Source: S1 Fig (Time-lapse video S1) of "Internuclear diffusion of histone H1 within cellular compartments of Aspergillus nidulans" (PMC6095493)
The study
The authors follow fluorescently tagged linker histone H1 in nuclei of the filamentous fungus Aspergillus nidulans, whose hyphal compartments can hold several nuclei. Hyphae can fuse (anastomosis) to form heterokaryons, in which genetically distinct nuclei share one cytoplasm.

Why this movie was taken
Two strains with complementary nutritional markers were grown together to force a heterokaryon. One carries the native histone H1 fused to GFP (strain LO1699, green), the other histone H1 fused to RFP (strain HA344, red); each tag marks nuclei. One view: green and red overlaid on a grey transmitted-light image of the hyphae, in the upper middle of a black canvas. Deltavision widefield microscope, 100X oil lens, 30°C, deconvolved maximum projections. One frame every 15 min, about 15 h (0 to 900 min). No clock or scale bar is visible in the two frames checked.

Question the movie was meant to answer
Where are the green and red histone H1 signals in hyphae of the two strains, and does their distribution among nuclei change over time?

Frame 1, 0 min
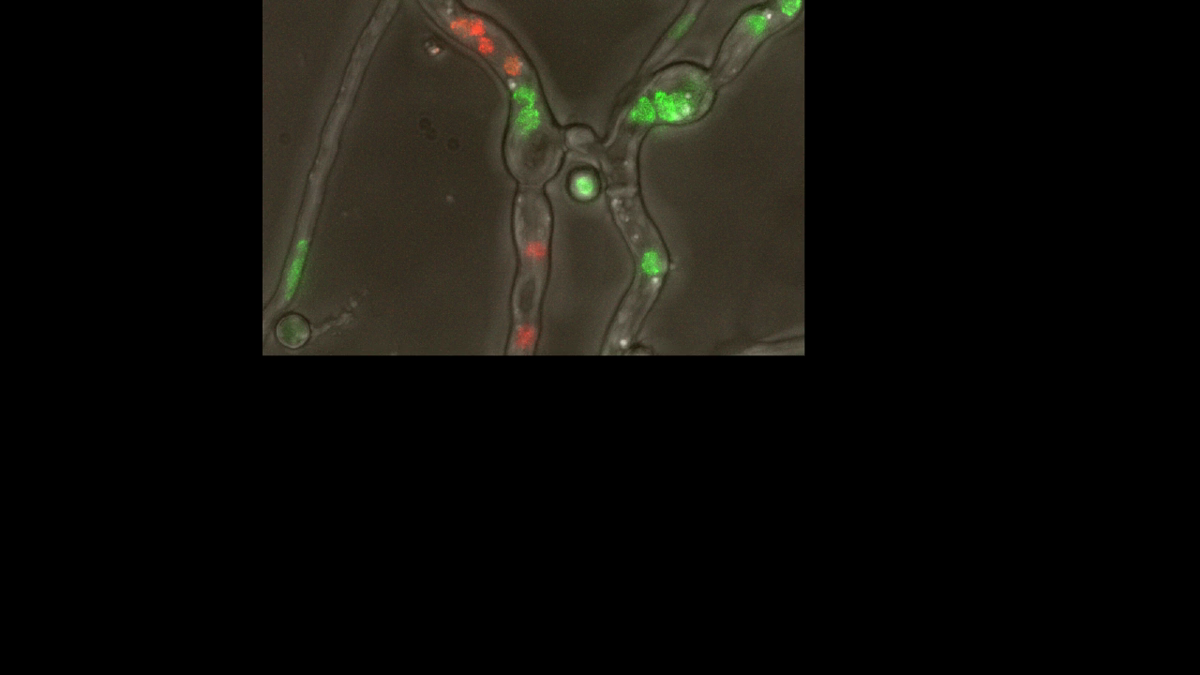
Two *Aspergillus nidulans* strains are meeting through hyphal fusion. Their hyphae are walled tubes divided by septa into compartments that can hold several nuclei. Linker histone H1 binds nucleosomes and the DNA between them, so each tag marks chromatin: H1-GFP in one strain, H1-RFP in the other. After anastomosis, unlike nuclei share one cytoplasm and can supply each other's missing nutritional functions. Histone mRNA is translated in the cytoplasm and the protein is imported, so a nucleus could in principle take up H1 encoded by its neighbour. The movie tests whether the tags stay with their original nuclei or become shared.

A short bridge, probably an anastomosis, joins a swollen cell, likely the old spore body, to the neighbouring hypha, whose nuclei carry H1-GFP. On the swollen cell's side, two H1-GFP nuclei lie just behind a file of H1-RFP nuclei with no visible septum between them, so this compartment already looks heterokaryotic. GFP nuclei probably entered through the bridge, though the crossing was not filmed. Most nuclei still show one tag; the RFP nucleus nearest the GFP pair looks slightly mixed, perhaps early exchange or out-of-focus overlap. Beyond the septum below the swelling, two nuclei show only RFP. The round, apparently ungerminated spore nearby holds H1-GFP.

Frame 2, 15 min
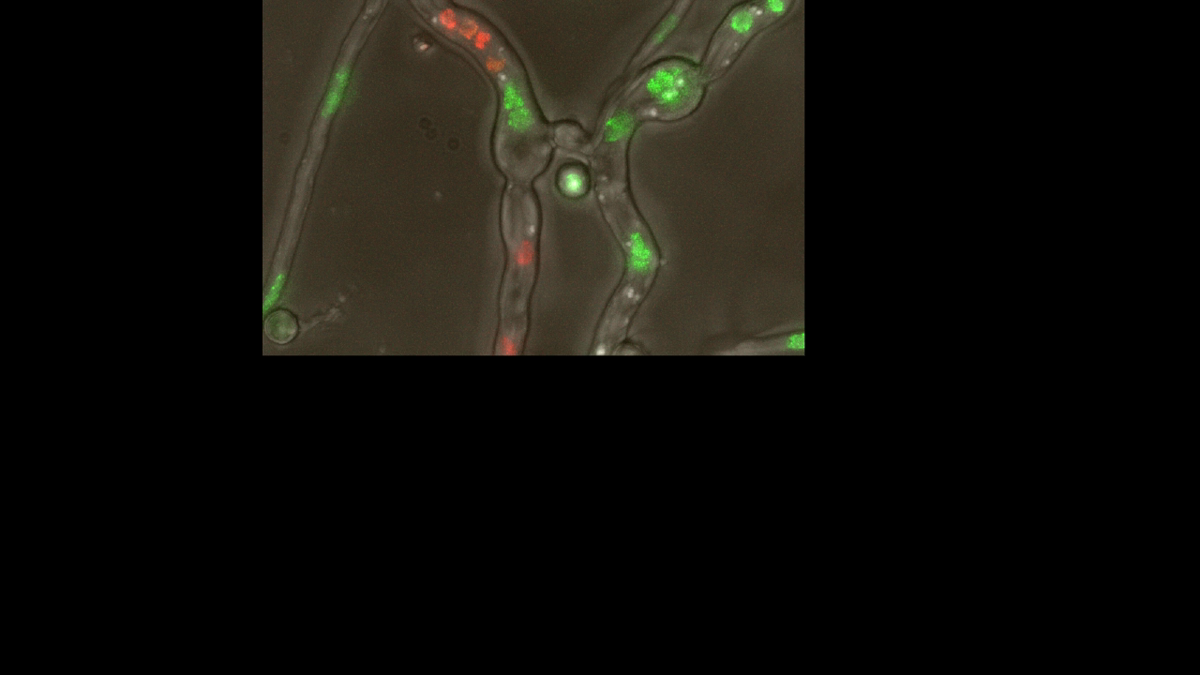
The fused cells are moving nuclei faster than they are visibly mixing H1. On the donor side, one H1-GFP nucleus has left the cluster in the swelling and now sits in the neck near the bridge. It has not entered the bridge, so this shows mobility, not a crossing. In other work, *A. nidulans* nuclei are carried mainly by microtubules and dynein, with cytoplasmic flow possibly contributing. The elongated GFP nuclei in the thin separate hypha also fit such transport; the additional one there could have arrived from outside the view or come from an unseen division.

In the mixed compartment, the GFP pair still trails the RFP file and shows no clear RFP. The adjacent RFP nucleus keeps its mixed tint, and one farther along may share it, whereas RFP nuclei beyond the septum still look unmixed. That contrast favours early H1-GFP import from shared cytoplasm over simple overlap, but the signal is weak.

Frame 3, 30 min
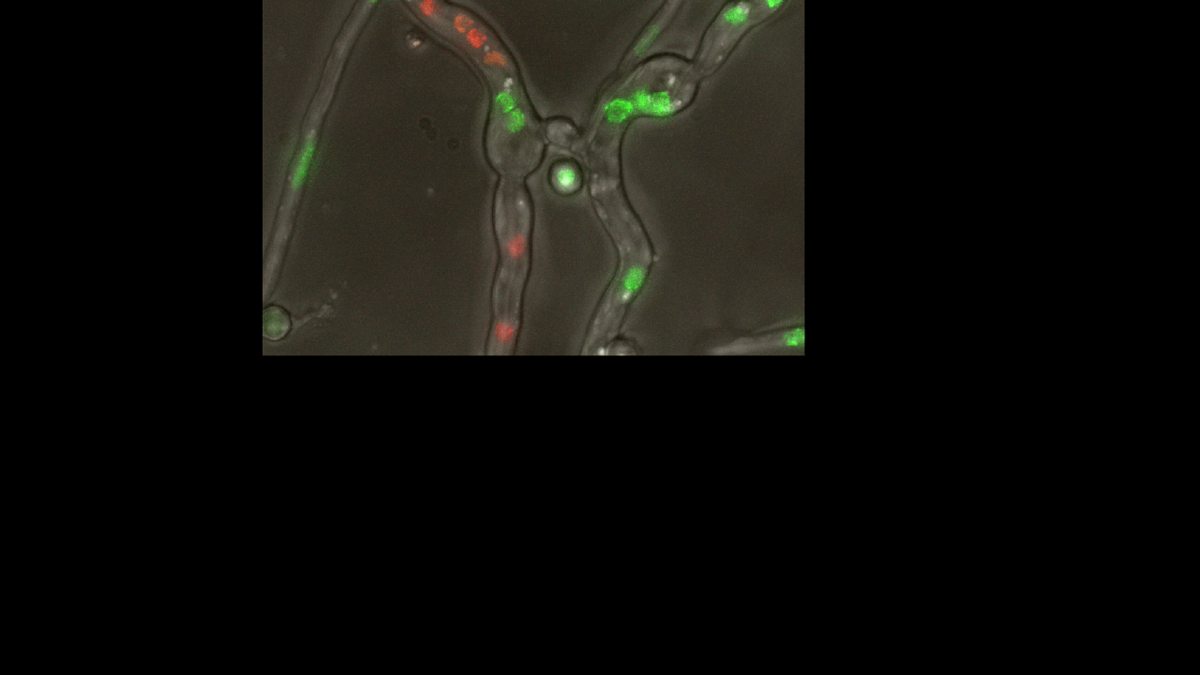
The fused pair is still redistributing nuclei without sending one across: the bridge holds no nucleus. On the donor side, the H1-GFP nuclei left in the swelling have moved to its neck and now queue behind the one that went first, which has not advanced and may have backed up slightly. In the thin separate hypha, one elongated GFP nucleus has travelled far along the tube while the nucleus ahead has left view and another enters behind, as expected of motor-driven transport, perhaps aided by flow.

In the mixed compartment, nuclei barely move and H1 sharing is uneven. The RFP nucleus nearest the GFP pair and the third along look mixed, while the one between them stays nearly pure RFP. Blur from the GFP pair would not skip a nucleus, so this favours real import; differing RFP content or histone uptake, perhaps set by cell-cycle stage, could explain the pattern. The GFP pair shows no obvious RFP, and nuclei beyond the septum remain RFP-only.

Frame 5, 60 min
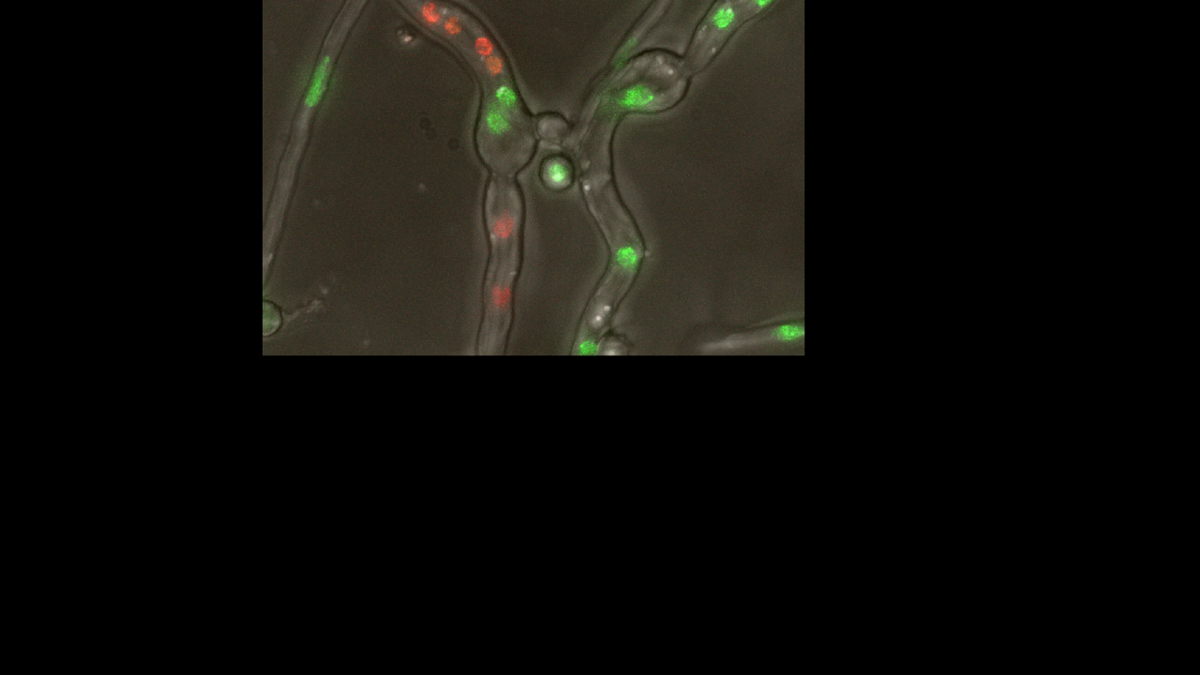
The mixed compartment holds its H1 pattern steady while its nuclei move. The RFP file drifts slightly toward the swelling and changes its spacing, yet the nucleus nearest the GFP pair and the third one along keep their mixed tint, and the one between them stays nearly pure RFP. The tint therefore travels with particular nuclei, which strengthens the case against blur. Mitosis in *A. nidulans* compartments is usually near-synchronous, so cell-cycle stage becomes a weaker explanation than differing histone content or uptake. The GFP pair shifts within the swelling but shows no clear RFP, and the nuclei beyond the septum stay RFP-only.

On the donor side, the cluster thins out without sending a nucleus into the bridge. By 45 min its H1-GFP signal has roughly halved, to about two nuclei's worth: one in the swelling and a dimmer one in the neck. The others may have slipped past a septum or out of focus, or movement during the z-stack may have enlarged the earlier cluster; the recipient gains none. In the thin hypha, one GFP nucleus moves on and another probably replaces it, unless the same one reversed.

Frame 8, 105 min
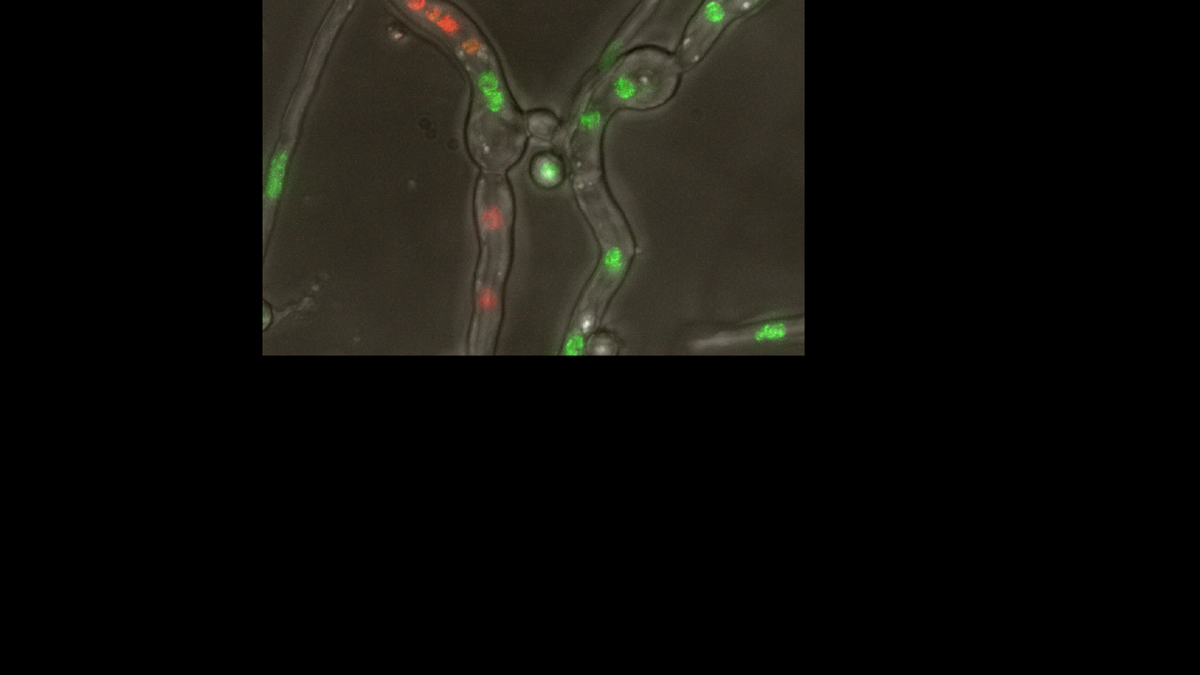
The mixed compartment shuffles its nuclei while one of them keeps gaining foreign H1. The RFP file moves away from the swelling in the same order, and in the nucleus nearest the GFP pair H1-GFP climbs from about a fifth to a third of its RFP signal, with RFP nearly unchanged. It rises while the pair is farther off, so this is import rather than blur. The second nucleus stays nearly pure RFP. The GFP pair first backs deeper into the swelling, one member reaching the mouth of the bridge at 75 min, then reverses and follows the file into the tube by 105 min. Their opposed, then shared, movement suggests that motors pull on individual nuclei rather than flow alone carrying everything. The pair carries a trace of RFP, about a twentieth of its GFP, which donor nuclei lack, so exchange is probably two-way but unequal. Beyond the septum, nuclei remain RFP-only.

On the donor side, two GFP nuclei separate and one returns to the neck without entering the bridge; only two can be counted, so overlap does not account for the whole earlier cluster. Past the donor's septum, a nucleus moves away and partly returns. The thin hypha's elongated nucleus also advances, backs up and advances again, unless different nuclei alternate.

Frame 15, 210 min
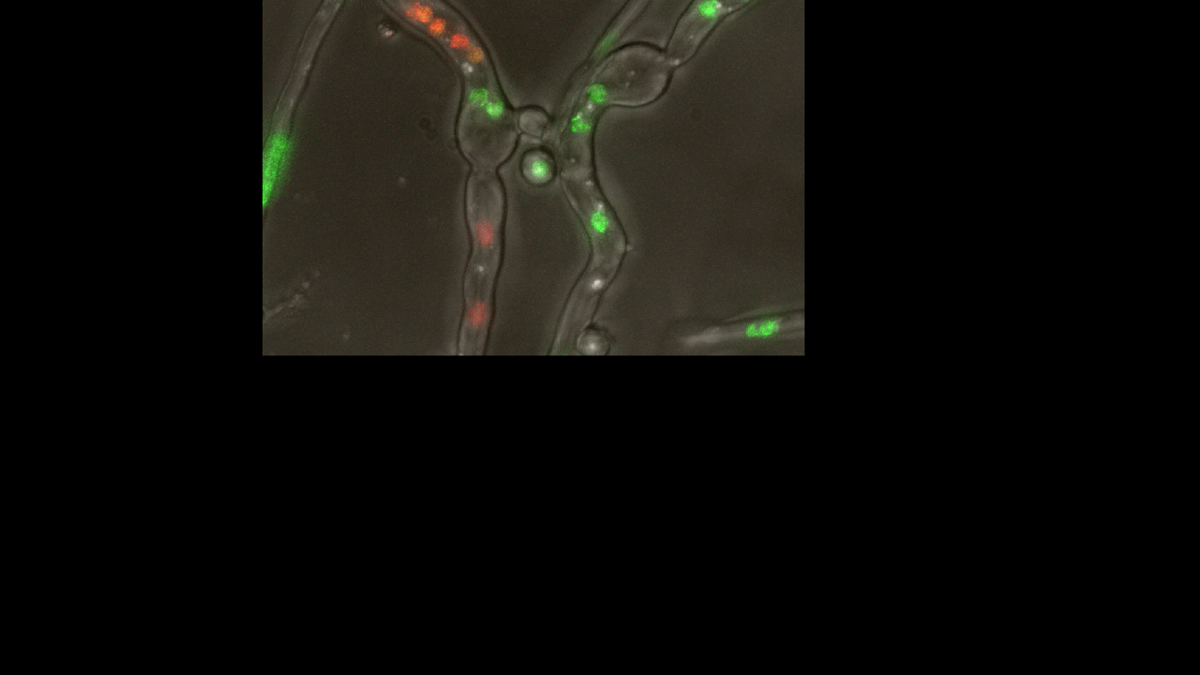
The mixed compartment is sorting nuclei by position while H1 is exchanged slowly and unevenly. The RFP file drifts back toward the swelling in its old order. The nucleus nearest the GFP pair reaches a GFP signal almost two-fifths of its RFP, about twice its starting share; the second holds near a tenth, and the third and the fourth, now fully in view, hold about a quarter to a fifth. The GFP pair retreats to the top of the swelling and carries faint RFP, now nearly a tenth of its GFP, so some RFP-tagged H1 is probably reaching it too. The two nuclei beyond the septum stay RFP-only. The number of nuclei followed is unchanged, so no division explains these patterns.

On the donor side, one GFP nucleus shuttles between swelling and neck until both settle in the neck. Past the septum, another swings back and forth, as expected if opposing motors pull on it. In the thin hypha, one nucleus leaves and another enters, probably the stretched one seen at the end.

The bridge stays empty, with wall-like lines at its ends, and donor nuclei show no RFP even though the recipient's GFP nuclei do. That argues against free H1 exchange through this bridge, so my earlier entry route is less secure.

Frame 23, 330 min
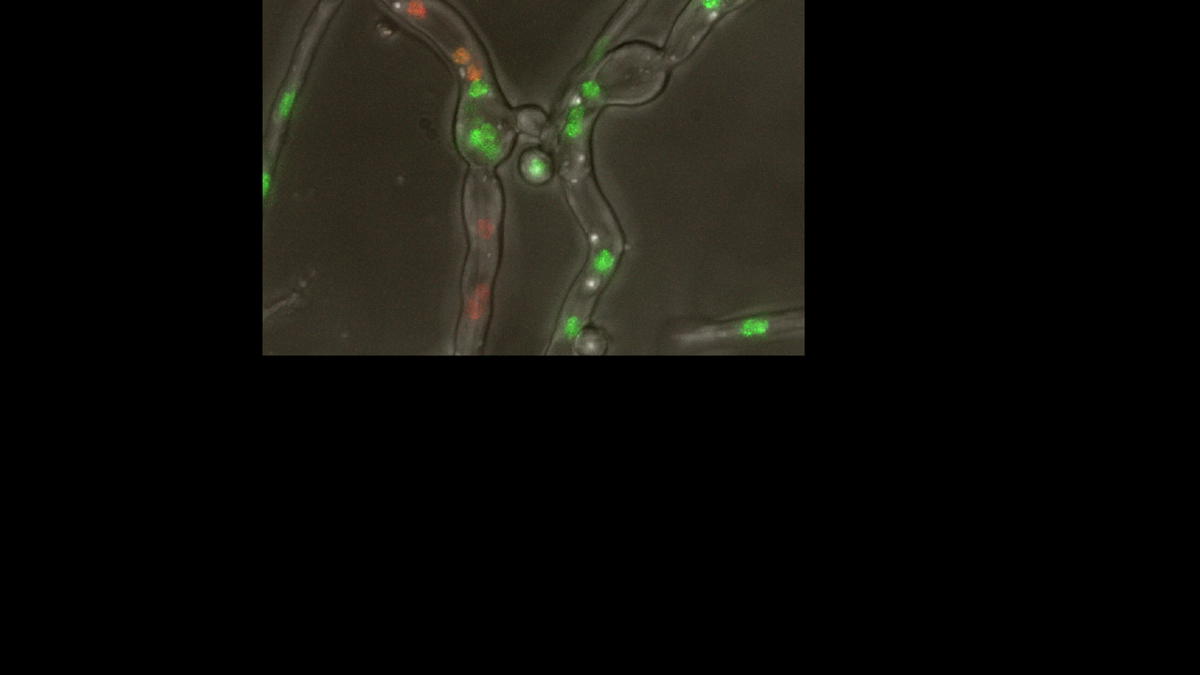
The mixed compartment is now moving its H1-RFP nuclei independently instead of as one file. By 225 min a mixed nucleus sits second, where the mostly RFP one had been, so that one was probably overtaken. The mixed nucleus nearest the H1-GFP pair then breaks away and travels alone toward the swelling while the others stay far up the tube; a redder mixed nucleus joins it by 300 min. At 300 min the newcomer is still behind, but by 315 min it lies closest to the GFP nuclei and the more GFP-rich one is behind it. Each keeps its own tag balance across the change, so the two passed each other; balance, not place in the file, identifies a nucleus.

The GFP pair separates, one member lingering beside the bridge mouth at 225-240 min without entering, then rejoins and splits again as one drops into the swelling. Its large, lobed shape there could hide an extra nucleus or reflect movement during the z-stack; no division is visible. Both carry only faint RFP, about a tenth of their GFP, which donor nuclei lack.

Beyond the septum, a third RFP nucleus appears at times and none gains GFP, consistent with little H1 exchange across it. Donor nuclei keep shuttling; the bridge stays empty.

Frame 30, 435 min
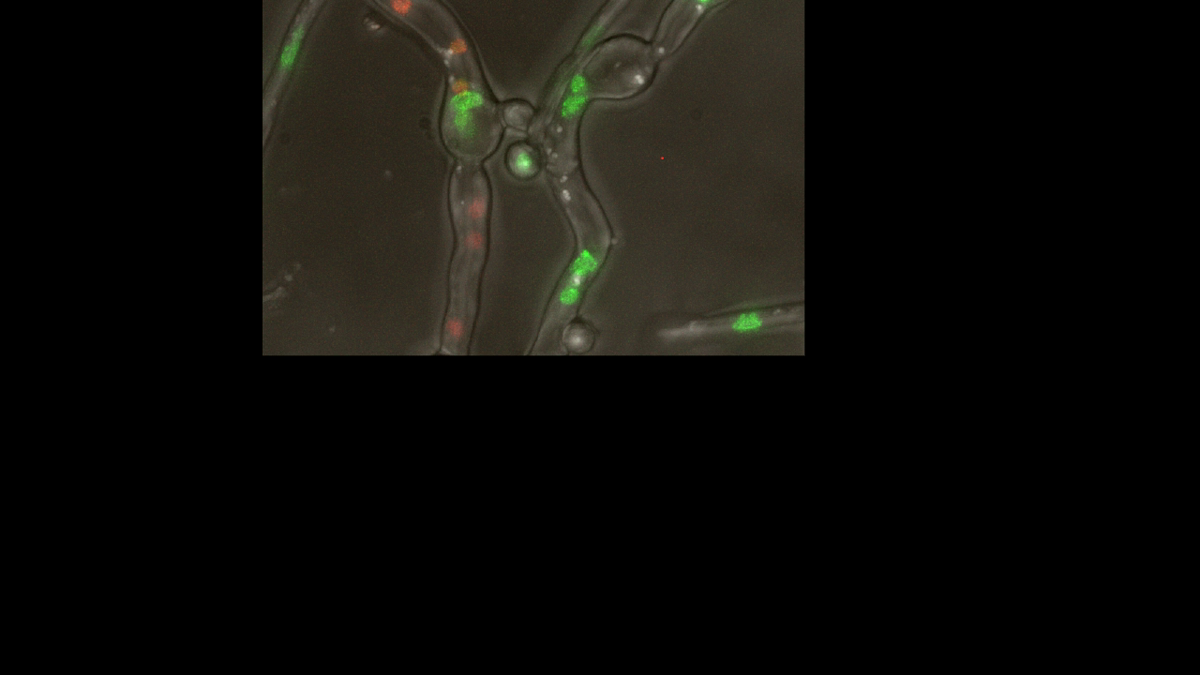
The mixed compartment now brings unlike nuclei into close contact, then separates them again without erasing their H1 differences. The H1-GFP pair first regroups at the top of the swelling as two ordinary-sized nuclei, so the large lobed shape at 330 min was probably one nucleus moving during the z-stack, not a hidden extra one. The two mixed nuclei descend beside them by 360 min and intermingle until about 405 min; the yellowest patches then are partly projection overlap. By 435 min the mixed nuclei have moved back into the tube, one well ahead, both still mixed, while the GFP pair remains overwhelmingly GFP. Nuclear contact therefore produces neither visible fusion nor rapid equalisation, consistent with slow, selective import through the cytoplasm. The RFP nucleus farther up the tube remains redder.

Beyond the septum, three RFP nuclei bunch and spread without gaining GFP. On the donor side, one nucleus approaches the bridge at 345 min but turns back; the bridge remains empty.

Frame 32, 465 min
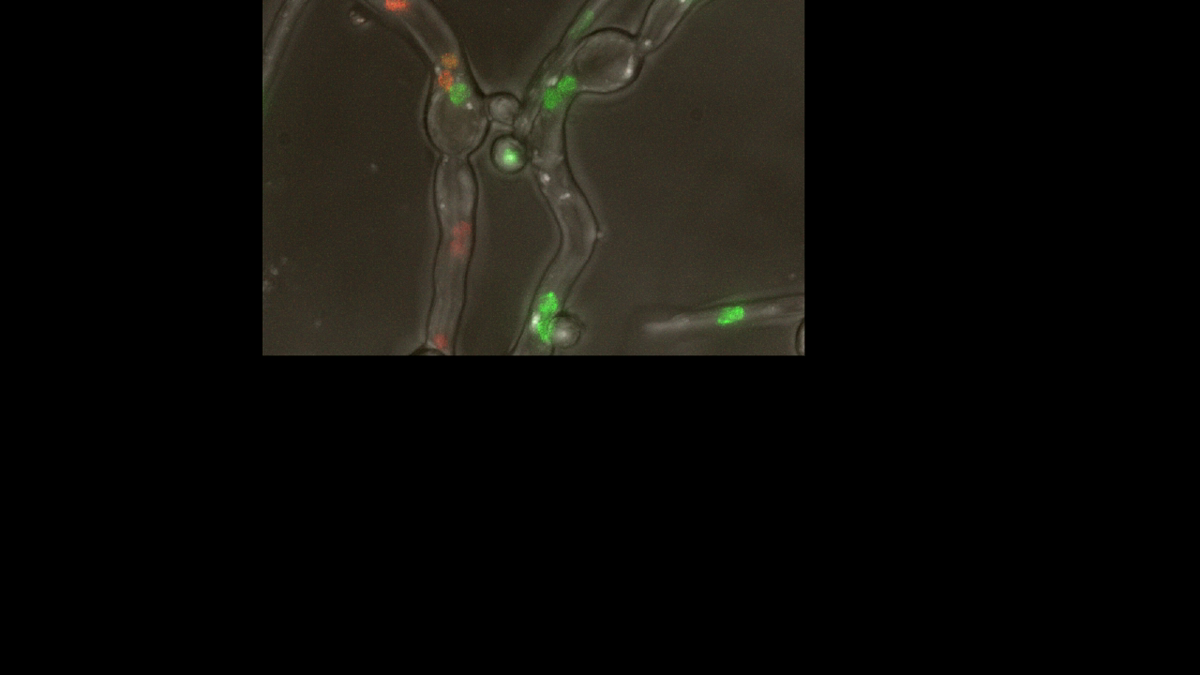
The mixed compartment packs its nuclei together and lets them change places, but each still keeps a recognisable H1 balance. The H1-GFP pair leaves the swelling for the mouth of the tube as the upper mixed nucleus comes down to meet it, so by 450 min the group overlaps and its yellow patches cannot be read as new import. By 465 min the yellower mixed nucleus, which was nearest the GFP pair, lies farther up the tube and the redder one is lower, so the two probably passed each other. This fits motors pulling nuclei individually.

Only one GFP nucleus can now be resolved. Its partner is probably hidden or out of focus; fusion or loss cannot be excluded. The visible one remains overwhelmingly GFP.

Beyond the septum, two RFP nuclei overlap, then partly separate, while the third moves away; none gains GFP. In the donor hypha, the pair past the septum travels away from the bridge along with a bright granule, suggesting shared transport or flow. The bridge stays empty.

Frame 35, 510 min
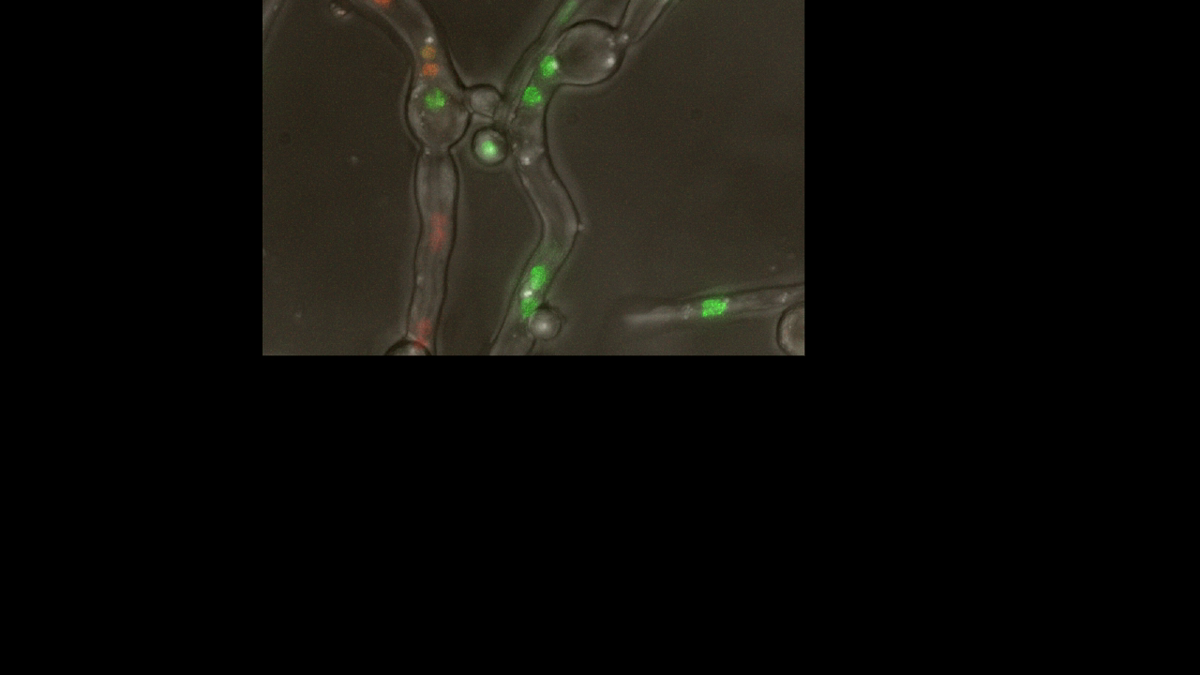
The mixed compartment lets unlike nuclei leapfrog without changing their H1 identity. The redder mixed nucleus slips past the H1-GFP nucleus into the swelling by 480 min; by 495 min their order has reversed again, and at 510 min the GFP nucleus lies alone in the swelling with both mixed nuclei above it. Because these two carry clearly different tags, this passing is firmer than the one I inferred at 465 min, and opposite movements in one tube favour motors pulling individual nuclei over bulk flow. Neither mixed nucleus visibly turns yellower: GFP stays near half of RFP in one and below a third in the other. Even standing alone, the GFP nucleus has an RFP signal about a tenth of its GFP, which donor nuclei lack, so this is unlikely to be spill from a neighbour.

Its GFP partner is still missing after several rearrangements, so simple overlap is less likely. Departure, persistent defocus, loss or fusion remain possible, though the remaining nucleus is not obviously larger.

In the donor hypha, the pair past the septum heads toward the bridge, then turns back with the bright granule still close by, suggesting linked transport. The bridge stays empty, and nuclei beyond the recipient's septum remain RFP-only.

